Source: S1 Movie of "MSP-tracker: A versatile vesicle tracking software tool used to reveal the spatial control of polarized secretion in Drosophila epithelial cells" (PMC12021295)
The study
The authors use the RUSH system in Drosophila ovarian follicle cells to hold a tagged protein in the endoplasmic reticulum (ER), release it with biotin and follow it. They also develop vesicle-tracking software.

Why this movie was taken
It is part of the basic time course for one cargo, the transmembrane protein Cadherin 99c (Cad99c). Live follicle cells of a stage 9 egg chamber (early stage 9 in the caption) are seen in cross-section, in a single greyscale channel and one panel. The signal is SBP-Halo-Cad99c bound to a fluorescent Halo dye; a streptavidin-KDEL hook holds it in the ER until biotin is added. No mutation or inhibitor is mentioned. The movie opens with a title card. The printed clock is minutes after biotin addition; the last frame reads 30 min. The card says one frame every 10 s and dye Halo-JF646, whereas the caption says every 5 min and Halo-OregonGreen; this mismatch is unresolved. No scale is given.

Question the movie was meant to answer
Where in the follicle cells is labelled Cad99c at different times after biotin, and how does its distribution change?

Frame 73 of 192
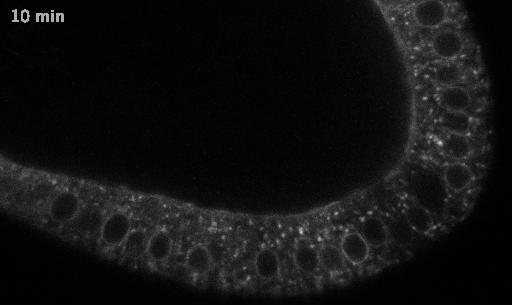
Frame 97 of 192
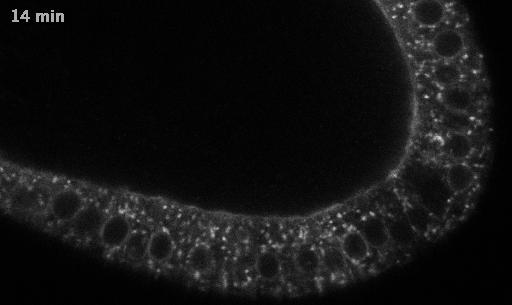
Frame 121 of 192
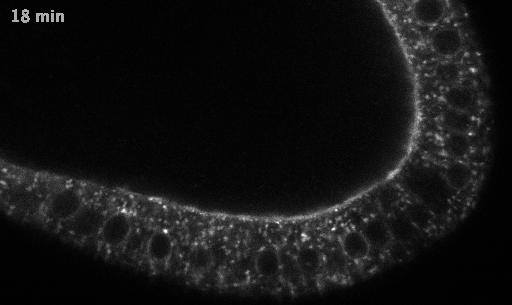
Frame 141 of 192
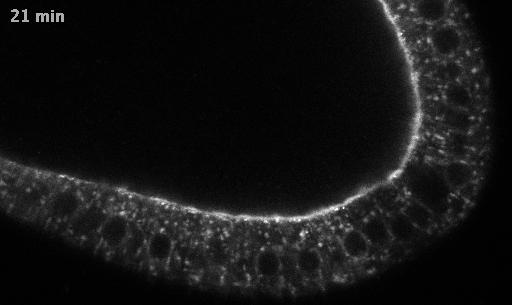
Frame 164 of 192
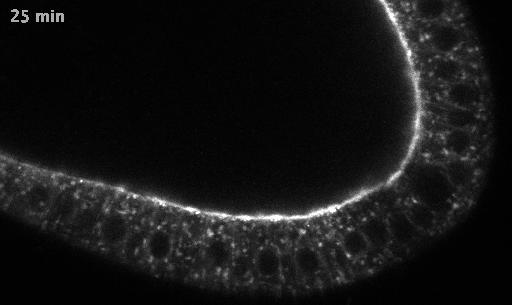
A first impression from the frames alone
Apical delivery spreads along the epithelium with a lag much longer than the lag in puncta formation. Seen in frames: puncta appear only about 2-3 min later along the flat stretch, but its apical band starts about 10 min later than at the curved end, with mid-epithelium in between. Inference: a delay in biotin arrival should shift both steps about equally, so the extra delay probably lies in Golgi exit, carrier transport or fusion. The curved end is probably posterior. Established knowledge: posterior follicle cells receive a distinct EGFR-dependent fate, so apical secretion competence could be regionally patterned at stage 9. This is a guess. A surface cut at different tilts, or more cargo being needed before a band becomes visible, could also contribute.

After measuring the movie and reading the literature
Cargo surfaces first at one egg-chamber end
In the single fly egg chamber that could be timed, a released cell-surface protein reaches the apical edge about 3 minutes early on one small patch at the curved end and late on the far flat stretch, but the data do not show that this lag arises after the Golgi rather than being carried over from earlier steps.

What the data cannot decide comes first. There is one egg chamber in one plane, no opened movie repeats the measurement (0 of 3 could), and there is no biotin control or fate marker.

Once released from the ER, Cad99c gathers in bright puncta, most presumably Golgi, then forms an apical line facing the oocyte. The first reader saw the line start about 10 min later on the flat stretch than at the curved end, with puncta only 2-3 min apart, and placed the extra delay after the Golgi.

I straightened the epithelium and timed both steps by region. The order is real: the line passes a fixed brightness rise at 10.0 min at the curve, 14.0 in mid-epithelium and 18.0 on the far flat stretch; puncta start at 7.3, 8.2 and 11.5 min.

The extra delay of the flat stretch is not supported. Its final apical signal is 40 grey levels against 107 at the curve, so a fixed threshold is crossed late. Timed on its own scale the line lags 3.3 min at half-rise and the puncta 3.5; extra lag 0.0 [-2.0, 1.8]. Lags up to about 2 min are not excluded. The cells there are shorter and the band broader, but tilt is untested and does not explain all of the low gain.

Nor does the line spread steadily. It starts early in one patch: half-rise before 17.5 min in 5 of 5 blocks there, 2 of 5 in the adjoining dark-cell zone and 0 of 39 elsewhere. A fixed threshold is less selective (11 of 39 elsewhere also early). The patch was chosen after seeing the kymograph. Its line leads mid-epithelium by 2.8 min at half-rise [2.5, 3.2]. Its puncta lead by 1.2 min, poorly measured, and the excess is 1.7 [-3.7, 4.2] at half-rise and 3.3 [-1.0, 4.7] at 10%. The pooled curve had given 2.8 [0.5, 4.2] at 10%, shrinking to 1.0 [-0.2, 2.3] at half-rise. The rest of the curve shows no excess.

One result cuts against a simple carried-over delay: on the top arm, puncta are later than in mid-epithelium but the line is not, a lag shorter by 2.0 min [0.5, 3.7] at half-rise. Lag may therefore vary between regions, but not in the pattern claimed.

Passages and figures read in the paper (Figs 1, 2, 5, S2, S3) show pooled or single-region results. Posterior anchoring cells have a distinct apical surface (PMC10883949), but EGFR or JAK-STAT control here is a guess.

Seen: early patch, late weak flat stretch. Untested: cause, mechanism, posterior identity, generality.

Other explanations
A. Faster last steps of apical delivery in the patch (about 15%). For: 5 of 5 blocks early at half-rise against 0 of 39 elsewhere outside the dark-cell zone; rise centred on the apical edge with flat subapical signal, visible in raw frames; pooled curve s445-540 extra lag versus mid 2.8 [0.5,4.2] at 10%. Against: pooled value falls to 1.2 [-0.3,2.7] at 20% and 1.0 [-0.2,2.3] at 50%; in the patch alone all intervals include zero and the puncta lead is poorly measured; blocks at s505-540, still on the curve, show no extra (0.0 [-1.3,1.8] at 10%, -0.3 [-1.2,0.8] at 50%).
B. Local oddity or geometry at the patch (about 15%). For: it adjoins a dark low-ER cell and crowded elongated nuclei, the dark zone shares the early half-rise in 2 of 5 blocks, and the patch band is wider (9-11.5 px). Against: width and edge blur do not correlate with half-rise time over the contour (rho 0.02, -0.27).
C. Starting cargo amount (about 5%). ER does not correlate with band half-rise (rho -0.13) but does with band-minus-puncta lag (rho -0.51), so it may shorten the lag.
D. Biotin arrival alone: part of the best explanation; does not explain low left gain or the top arm.
E. Longer travel distance: contradicted; late left cells are the shortest.

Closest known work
Nearest: PMC12021295 (source, passages and figures opened). Same cargo and this movie; gives pooled kinetics and stage 8 versus 9 apical bias. What is left as new: one patch of early apical signal within one chamber.
PMC4958304 (passages opened): Cad99C goes apically in Rab11 endosomes via dynein then MyoV; same cargo and tissue, no regional timing in the passages read.
PMC10883949 (passages opened): about 20 posterior anchoring follicle cells keep tight oocyte contact and make apical filopodia under JAK-STAT; a possible basis for a distinct posterior apical surface, not secretion timing.
PMC6325903 (only its abstract opening seen): JAK/STAT and EGFR specify posterior follicle cells.
Searches showed no report of regional secretion timing in follicle cells; they cover titles and abstracts only.

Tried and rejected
First band metric mislocated the edge at the curve and crashed; replaced. Back-extrapolated onset was unstable in weak left bins (0.2 and 2.3 min). Single-block puncta times are noisy, including values of 3.0 min, which inflates the patch's puncta intervals. The band-on-puncta slope 0.41 is attenuated by that noise and not used as evidence. Late basal-edge heights failed in two regions. S3 CellMask polar timing run twice: the first contour left the tissue, the second gave gains of -15 to 36 and no usable onset in most sectors; a failed test, not a negative. My first submission treated the pooled curve's extra lag of 2.8 [0.5,4.2] at 10% as a surviving claim; restricting to the patch removed that support, so interpretation and probability were lowered.

